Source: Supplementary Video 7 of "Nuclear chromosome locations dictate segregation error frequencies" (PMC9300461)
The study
The authors ask whether all chromosomes are equally likely to mis-segregate in mitosis, and whether a chromosome's place in the interphase nucleus matters. They use single-cell sequencing, FISH and live imaging in untransformed and cancer cell lines.

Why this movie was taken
It is part of kinetochore tracking in U2OS, a chromosomally unstable human cancer line; no drug treatment is mentioned for it. The cell stably expresses CENPA-GFP (centromeres/kinetochores; apparently the white spots) and mCherry-α-tubulin (microtubules and spindle poles; apparently red). The line also carries photoactivatable GFP-α-tubulin. Paired coloured dots (orange, yellow, green, magenta) are overlays, probably marking tracked kinetochore pairs; the colours are not explained in the text. Single panel, multipoint scanning confocal, z-stacks of 15 slices 1 µm apart, one frame per minute; the printed clock runs from 0 to 82 min. The scale bar is labelled 5 µm in the frames (the caption says 2 µm).

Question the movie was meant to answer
How do individual kinetochore pairs move during mitosis, and does their behaviour depend on where they start relative to the spindle poles?

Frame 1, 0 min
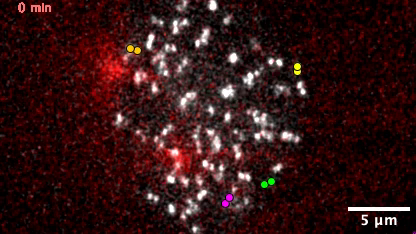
This U2OS cell is entering mitosis and must gather dozens of replicated chromosomes onto a bipolar spindle. CENPA, the centromere-specific histone H3 variant, marks where each kinetochore assembles, and many spots appear as close doublets, as expected for sister kinetochores. Tubulin marks the microtubules growing from the two centrosomes. Normally, kinetochores are caught first along microtubule sides, moved by dynein and CENP-E, then converted to end-on attachments to opposite poles. Aurora B destabilises faulty attachments, and unattached kinetochores hold back anaphase.

The cell is probably in late prophase with its nuclear envelope still closed. The kinetochores are scattered through a nucleus-sized volume with no plate, a faint CENPA haze fills the space between them, and away from the asters tubulin is dimmer there than in the surrounding cytoplasm. The envelope itself is unlabelled. The centrosomes have separated by about 9 µm in projection, but both lie toward one side of the chromosome mass, one at its edge and one over it.

Starting positions therefore differ: the orange pair sits about 2 µm from a pole, magenta (about 5 µm) and green (about 7.5 µm) lie farther out at the periphery, and yellow is over 10 µm from either. The experiment asks whether such geometry affects how each pair congresses, since a pair lying near or behind a pole may have a harder route to the equator.

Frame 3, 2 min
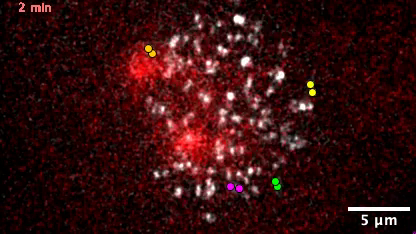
The cell breaks down its nuclear envelope between 0 and 1 min and begins prometaphase. The CENPA-GFP haze of the chromosome region, probably unbound nuclear CENPA, falls to about a third by 1 min, just as tubulin there rises from below to above the cytoplasmic level. The envelope is unlabelled, but loss of a nuclear pool together with entry of a cytoplasmic one is what its opening should produce. The asters also strengthen; mitotic centrosomes are known to nucleate more microtubules, and these can now reach the kinetochores.

The kinetochore cloud begins to contract, and the poles come about 2 µm closer in projection, to roughly 7 µm, though tilting could contribute. Microtubule pulling may draw the system inward. So may the actomyosin network around the nucleus, which in U2OS contracts just after envelope breakdown [PMC13258745]; the movie reports neither force.

The orange pair is now only about 1.5 µm from its pole, mainly because the pole approached it. Yellow is still more than 10 µm from either. The green and magenta pairs reorient without consistent stretching between sisters, which gives no sign yet of stable bipolar attachment.

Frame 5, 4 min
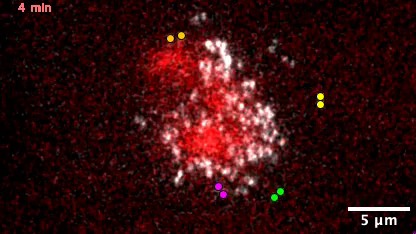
In early prometaphase the cell is now gathering most chromosomes in toward the young spindle. Over two minutes, most abruptly in the last, the scattered CENPA spots collect into a dense arc around the lower pole and beside the upper one, while tubulin fills in between the asters. Dynein-driven transport along microtubules is fast enough for this. Contraction of the actomyosin network left around the nucleus is an equally good candidate, since in U2OS it pushes peripheral chromosomes inward just after envelope breakdown [PMC13258745], and neither motor nor actin is labelled. There is still no plate. Pole spacing stays near 7 µm, so both asters have shifted together toward the chromosomes rather than continuing to converge.

The yellow pair has been left behind: it drifts slightly outward while its neighbours retreat inward, suggesting it is not yet captured productively. Another, unmarked pair is also left out beyond the mass. Green likewise stays peripheral, and magenta remains at the arc's outer edge. Orange travels with the upper pole but sits behind it, away from the other pole. Its sisters separate from about 0.5 to 0.9 µm in the last minute, but this could be reorientation, so it does not establish bipolar attachment.

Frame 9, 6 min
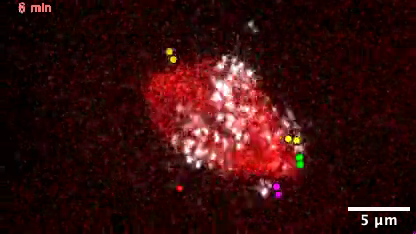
By 8 min the spindle has become clearly bipolar and most chromosomes are moving to its middle. The aster centres separate from about 7 to 10 µm in projection, mostly after 6 min, as the lower pole emerges through the kinetochore arc and the axis swings by about 25° in plane. Kinesin-5 sliding of antiparallel microtubules probably contributes. A spindle tilted toward the viewer, with its chromosomes in a ring, would also look like an arc around one pole and lengthen as it levelled, so elongation and levelling cannot be separated here. Kinetochores now form a loose band roughly perpendicular to that axis, an early plate, probably through CENP-E, polar ejection forces and growing bipolar attachment.

The yellow pair moves inward about 5 µm between 4 and 6 min, then stalls beside the lower pole. This suggests capture and poleward transport, probably by dynein. Green makes a similar, shorter run. Magenta and orange remain behind the lower and upper poles. All four pairs are therefore polar while most chromosomes congress, and none shows sustained sister stretching. At least one unmarked pair has gathered at the lower pole with them.

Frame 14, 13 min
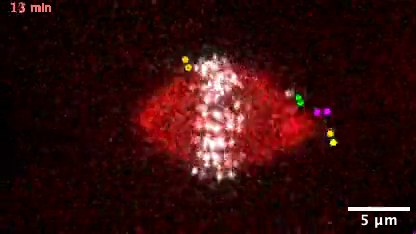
The cell has built a metaphase-like plate, but it has left several chromosomes at one pole. Between 8 and 13 min the loose band tightens into a straight plate across the spindle. Some spots within it now lie as doublets along the pole-to-pole axis, suggesting that many sisters are bioriented. The spindle meanwhile swings by roughly 30°, probably through cortical dynein pulling on astral microtubules. It spans about 14 µm tip to tip with little change from 10 min.

The orange pair leaves its pole: after lingering there until 11 min, it travels about 4 µm in two minutes to the plate's edge. CENP-E is the likely motor, either gliding the pair along microtubules or helping it gain end-on attachments [PMC12540835]; the movie cannot tell which.

Magenta and yellow remain behind the opposite pole, where few microtubules lead to the equator. Green and an unmarked pair sit just plateward of that pole, without clear congression. By contrast, an unmarked pair that lay far out but level with the future equator is no longer isolated by 10 min and has probably joined the plate. If unattached, the polar kinetochores should sustain the checkpoint; no anaphase is visible.

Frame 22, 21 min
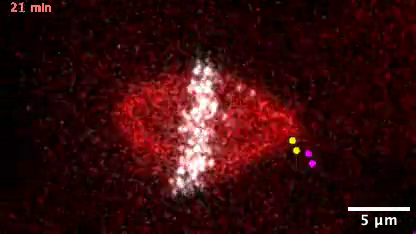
The cell is recovering some of its stranded chromosomes, although two tracked pairs remain at one pole. The orange pair slips about 3 µm back toward its own pole at 14 min, then returns to the plate's edge by 16 min. Its first attachment was probably unstable, perhaps lateral. Its overlay then stops, so its incorporation into the plate is likely but not shown.

The green pair does congress, moving about 3.5 µm along the spindle's flank between 14 and 17 min, then pausing short of the plate. Its sisters spread from about 0.6 to 1 µm, roughly along the spindle axis, and stay spread through 19 min, which suggests that it is becoming bioriented. Its overlay then ends.

An unmarked pair shares this pole: it lingers beside or behind it from 13 to 18 min, then moves down the same flank by 20 min. At 21 min one doublet, about 1 µm apart and pointing along the axis, stands short of the plate; it may be this pair or green.

Yellow and magenta only shuffle around their pole as the spindle rocks, without lasting stretch. The plate has narrowed, yet anaphase has not begun, consistent with a checkpoint sustained by these polar kinetochores.

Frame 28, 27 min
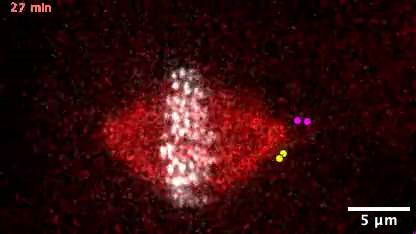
The cell is holding in metaphase, with most chromosomes at the equator and the yellow and magenta pairs still at one pole. Anaphase has not started: from 24 min the CENPA band broadens from about 2.5 to 3.5 µm, but it remains one crowded band and the spindle stays near 15 µm. Many spots line up along the spindle axis, so the broadening could reflect bioriented sisters under tension and oscillating, although a tilting plate would look similar. The plate also turns by about 10°, the spindle axis by rather less, which leaves the plate squarely across the spindle. The flank doublet, whether green or the unmarked polar pair, is no longer distinct after 21 min; it probably joined the plate, but this is not resolved.

The polar pairs behave differently. Yellow swings out along the spindle's flank, from about 1.5 to over 3 µm from the pole by 24 min, mostly sideways and only about 1 µm toward the equator, then returns, suggesting an attachment too weak or short-lived for congression. Magenta swings around behind the pole, its sisters pointing roughly along the axis from 24 min without lasting stretch. One sister may be tethered to that pole, but neither pair shows biorientation.

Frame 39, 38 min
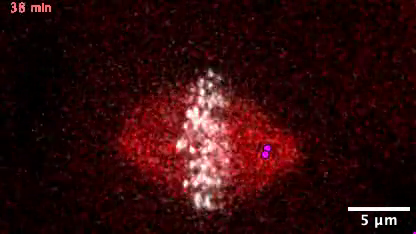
The cell finally draws its two stranded chromosomes out from behind the pole, after roughly 20 minutes of metaphase delay. Between 27 and 31 min, yellow moves from the spindle's flank onto the pole while magenta closes in just behind it. Dynein probably brings them there, although spindle rocking contributes. Yellow then travels about 4 µm from the pole toward the plate by 34 min, at over 1 µm/min, its sisters 0.6–0.7 µm apart. At 35 min it pauses and its sisters spread to about 0.8 µm, along the spindle axis, the first hint that it is being pulled from both poles. In other work on U2OS and RPE1 cells, polar pairs also stretch and turn along the axis as they congress, which favours end-on attachment over gliding alone [PMC12540835]. Its overlay ends by 36 min, so its arrival at the plate is likely but not shown.

Magenta passes the pole by about 34 min, then stalls 2.5–3 µm inside it. At 38 min its sisters lie unstretched and across the spindle axis, so biorientation is unproven.

The spindle stays near 15 µm with no sister separation in the plate, consistent with a checkpoint still held by magenta.

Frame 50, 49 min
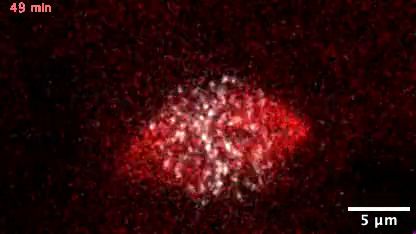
The cell has probably just entered anaphase, after tilting its spindle with the last tracked pair apparently gone from the pole. Magenta's overlay stops by 39 min and no isolated CENPA doublet remains near the pole. It has probably congressed, though this is not shown.

From about 42 min the plate opens from a band about 4.5 µm deep into a rounded disc about 7 µm across by 45 min, while the pole spacing shortens from about 14.5 to 13.5 µm. This fits the spindle tilting, so that the plate is seen obliquely, rather than chromosomes scattering. The axis also turns by about 15° in plane. Cortical dynein pulling on astral microtubules probably drives both.

The disc then holds until 48 min. Within the next minute the kinetochores abruptly spread to about 10 µm along the axis, in what look like two overlapping oblique discs, and the spindle lengthens to nearly 16 µm. This suggests checkpoint release, cohesin cleavage by separase and sisters moving apart, but further tilting could mimic it. Clearly separated sets would confirm it.

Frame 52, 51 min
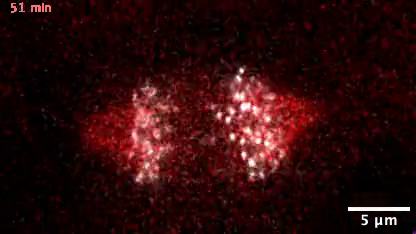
The cell is clearly in anaphase: its sister kinetochores have parted into two sets, confirming the tentative reading at 49 min. The sets can be told apart at 50 min, about 6 µm between centres, and reach roughly 8.5 µm by 51 min. Separase has presumably cut cohesin across most of the complement, so the checkpoint that the late polar pairs probably sustained is now off.

Two movements seem to combine. The spindle lengthens from about 16 to 19 µm (anaphase B, probably midzone sliding and cortical dynein pulling). In the last minute each set also ends up slightly closer to its pole, suggesting anaphase A by kinetochore-fibre shortening. The sets are now seen more nearly edge-on, so the spindle returning toward the image plane may exaggerate both.

Segregation is not quite uniform. A few CENPA spots trail about 2 µm behind one set, and a dimmer one trails the other at the matching place along the axis, about 3 µm away, as late-separating sisters would. A faint CENPA smear also lies in the gap; it could be a stretched kinetochore or midzone background. With the overlays gone, none can be tied to a tracked pair.

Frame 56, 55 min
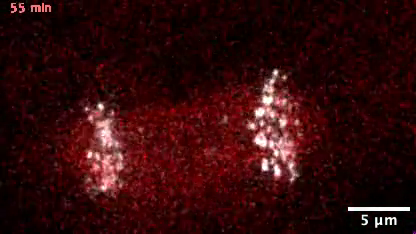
The cell is carrying its two kinetochore sets deep into opposite halves, in late anaphase. The distance between their centres grows from about 8 to 14 µm, slowing from roughly 2 to 1 µm/min. The polar tubulin cones reach about 20 to 21 µm apart by 53 min and show no clear further spread, while each set closes on its pole. Anaphase B therefore seems to dominate early, with kinetochore-fibre shortening (anaphase A) adding to it later, although fading tips blur this division.

Polar tubulin weakens as a diffuse signal fills the space between the sets. This probably reflects half-spindle disassembly, expected as Cdk1 activity falls, and midzone assembly, though no distinct bundle or cleavage furrow is resolved.

Most trailing CENPA spots rejoin their sets, which become narrower, but one on each side does not. These two can be followed every minute from 51 to 55 min, each ending about 2 µm behind its set, while the gap between them widens from about 3 to 7 µm. Their matched positions along the axis suggest lagging sister kinetochores of one chromosome, still being separated rather than stuck, though they are dim and cannot be linked to a tracked pair. The fainter smear between them persists without becoming a clear spot.

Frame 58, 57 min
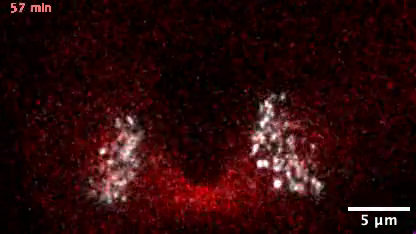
The cell has begun cytokinesis, with its cleavage furrow apparently cutting in mainly from one side. A notch excluding tubulin appears between the kinetochore sets at 56 min and deepens to roughly 6 µm by 57 min. The membrane is unlabelled, but this is best explained by the cortex folding inward. RhoA activated by midzone-associated centralspindlin and Ect2 normally builds the actomyosin ring that drives this.

The microtubules left between the sets are pushed toward the opposite side into a bowed band, brightest under the notch. The furrow is probably compacting the midzone, an early step toward a midbody.

The sets stay about 13–14 µm apart, so poleward segregation has paused. Instead they splay: their furrow-side ends close from about 14 to 11 µm while their far ends spread to about 17 µm, probably because the one-sided furrow bends the midzone and turns the daughter halves.

The lagging kinetochores catch up or nearly so. One is last distinct at 55 min; the other is about 1 µm from its set at 56 min and too faint to follow surely at 57 min. Lagging was therefore real but mostly resolved as the furrow closed, and neither is clearly trapped in its path.

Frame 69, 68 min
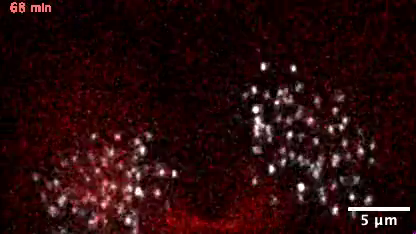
The cell has moved into telophase, and its two chromosome sets are probably reforming as daughter nuclei. Compact CENPA plates loosen into rounded clouds of discrete spots: the better-framed set widens from about 5 to 7 µm between 57 and 61 min, then more slowly to roughly 9 µm. This fits chromosome decondensation and nuclear growth after envelope reassembly, which normally follow Cdk1 loss and phosphatase activity. Plates turning toward the viewer may exaggerate the early widening, and neither DNA nor envelope is labelled.

The sets resume moving apart, from about 13 to 16 µm by 61 min, then hold roughly there. Midzone elongation or the daughters spreading apart probably drives this.

The furrow deepens further by 59 min, and the bowed midzone microtubules shift out to the field edge, so neither a compact midbody nor abscission can be judged.

From 59–60 min onward, two dim CENPA spots stay about 2 µm off one nucleus on its midzone side, too persistent for noise. One emerges where the lagging kinetochore had reached that set, and fainter spots at 57–58 min could join them, but the link is tentative. They could be mis-segregated chromosomes or merely peripheral centromeres.

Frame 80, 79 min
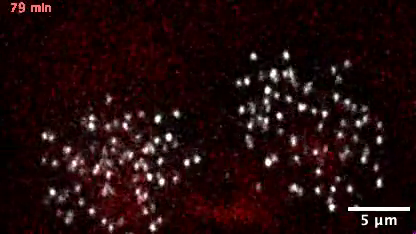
The cell is late in telophase, and its daughter nuclei are probably still expanding as they move toward an early G1 arrangement. Between 68 and 79 min the better-framed CENPA cloud widens only modestly, from about 9 to 11 µm, while its spots become more evenly spaced. This fits further chromatin decondensation and nuclear growth, with daughter flattening probably contributing.

The nuclei stay about 15 µm apart, so spindle elongation has evidently ended, and daughter respreading probably now sets their spacing.

A midzone tubulin band persists but weakens and shortens, suggesting partial disassembly, although bleaching or focus could contribute. No compact midbody or abscission is resolved. Diffuse tubulin fades over one nucleus and gathers slightly over the other from the mid-70s, possibly an interphase array re-forming.

The two off-nuclear CENPA spots now part company. One keeps station about 2 µm from its nucleus and is probably a peripheral centromere. The other drifts about 2 µm farther away, mostly around 73–75 min, and ends some 3.5 µm from that nucleus in the gap beside the midzone. A centromere inside the nucleus should not do this, so a chromosome or fragment outside it, possibly in a micronucleus, is more likely, though a CENPA aggregate is not excluded without a DNA marker.

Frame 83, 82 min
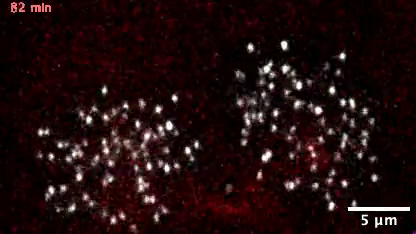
The two daughters are settling into late telophase, and chromosome segregation is over. The CENPA clouds stay about 15 µm apart and roughly 11–12 µm across. Both shift less than 1 µm the same way, with the better-framed one turning by only a few degrees. This is probably daughter-cell movement or nuclear rotation, so nuclear expansion has slowed below what three minutes can show.

The midzone tubulin band thins and dims but persists, consistent with continuing disassembly. Tubulin fades over one nucleus but stays concentrated over the other, possibly at a centrosome-based array. Abscission remains unresolved.

The two off-nuclear CENPA spots persist. The one near a nucleus moves with it and sharpens, which supports a peripheral centromere. The other, dimmer at 79–80 min but still followed every minute, lies beside the midzone, almost 3 µm from the nearest CENPA spot and 3.5–4 µm from either nuclear cloud, and does not share the nuclear drift. A missegregated chromosome, perhaps in a micronucleus, is possible, but without a DNA marker an aggregate cannot be excluded. Neither can be linked to a tracked pair, so whether initially polar chromosomes missegregate remains unanswered here.

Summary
This U2OS cell uses a microtubule spindle to bring its kinetochore pairs, marked by CENPA, to the equator, and probably delays separation until the last has attached. At 0 min the kinetochores are scattered and both poles lie toward one side. Nuclear envelope breakdown is inferred between 0 and 1 min, when the nuclear CENPA haze drops and tubulin enters. By 4 min most kinetochores gather near the poles, and by 8 min a bipolar spindle forms, through pole separation, levelling of a tilted spindle, or both. A plate exists by 13 min, but yellow, magenta, green and an unmarked pair remain near one pole. Orange reaches the plate's edge at 13 min, slips back, and returns by 16 min. Green moves plateward at 14–17 min, the unmarked pair at about 18–20 min, yellow at 31–34 min, and magenta only after about 34 min. Sisters begin to part between 48 and 49 min, about ten minutes after magenta's overlay ends, consistent with a checkpoint held by late polar kinetochores. A dim spot lags behind each set at 51–55 min, probably sisters of one chromosome. The sets reach about 14 µm apart by 55 min, the furrow ingresses at 56–57 min, and the kinetochore clouds expand through 82 min as daughter nuclei probably reform. One CENPA spot stays outside them. Abscission is not resolved.

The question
Partly. The movie shows how individual pairs move: inward toward a pole, lingering beside or behind it, then plateward at 1–2 µm/min, with reversals (0, 13 and 38 min frames, plus 4–8, 14–17 and 31–34 min). Green and yellow show their sisters spreading along the spindle axis as they near the plate (17–19 and 35 min), which suggests biorientation on the way. All four tracked pairs start near the edge of the kinetochore cloud and become polar, while most chromosomes congress by 13 min. An unmarked outlying pair level with the equator seems to join the plate by about 10 min without visiting a pole. This supports a role for starting position relative to the spindle axis. Distance to a pole alone does not predict the order: magenta began about 5 µm from a pole, nearer than green (about 7.5 µm) or yellow (over 10 µm), yet left last. No central pair is tracked for comparison, the pairs were chosen, and overlays end before anaphase, so neither causation nor mis-segregation of polar pairs is tested.

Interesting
1. Three of the four tracked pairs and an unmarked one stall at the same pole (13 min). That pole emerged through the kinetochore arc at 6–8 min, perhaps leaving them behind; centrosome age is another possibility. Confidence is low with one cell and chosen pairs. Tracking every kinetochore with a mother-centriole marker, then altering pole position, would separate these.

2. The spindle apparently tilts at 42–45 min, soon after magenta's overlay stops, and returns toward the image plane around anaphase. Cortical dynein may be repositioning it. Tilting is fairly likely; a link to the last attachment is a guess. Three-dimensional pole tracking, NuMA or dynein perturbation and a Mad2 reporter could test it.

3. A dim kinetochore lags behind one set at 51–55 min and reaches its edge at 56 min; from 59 min a dim CENPA spot leaves that same region, persists beside the nucleus, and drifts into the gap by the midzone (3.5–4 µm from either nucleus at 82 min). It may be the same chromosome, ending outside the nucleus. Persistence of the late spot is well supported; the link across 57 min is weak and an aggregate is possible. DNA and envelope markers would show whether it is a micronucleus, and carrying the pair tracks through anaphase would show whether it had been polar.

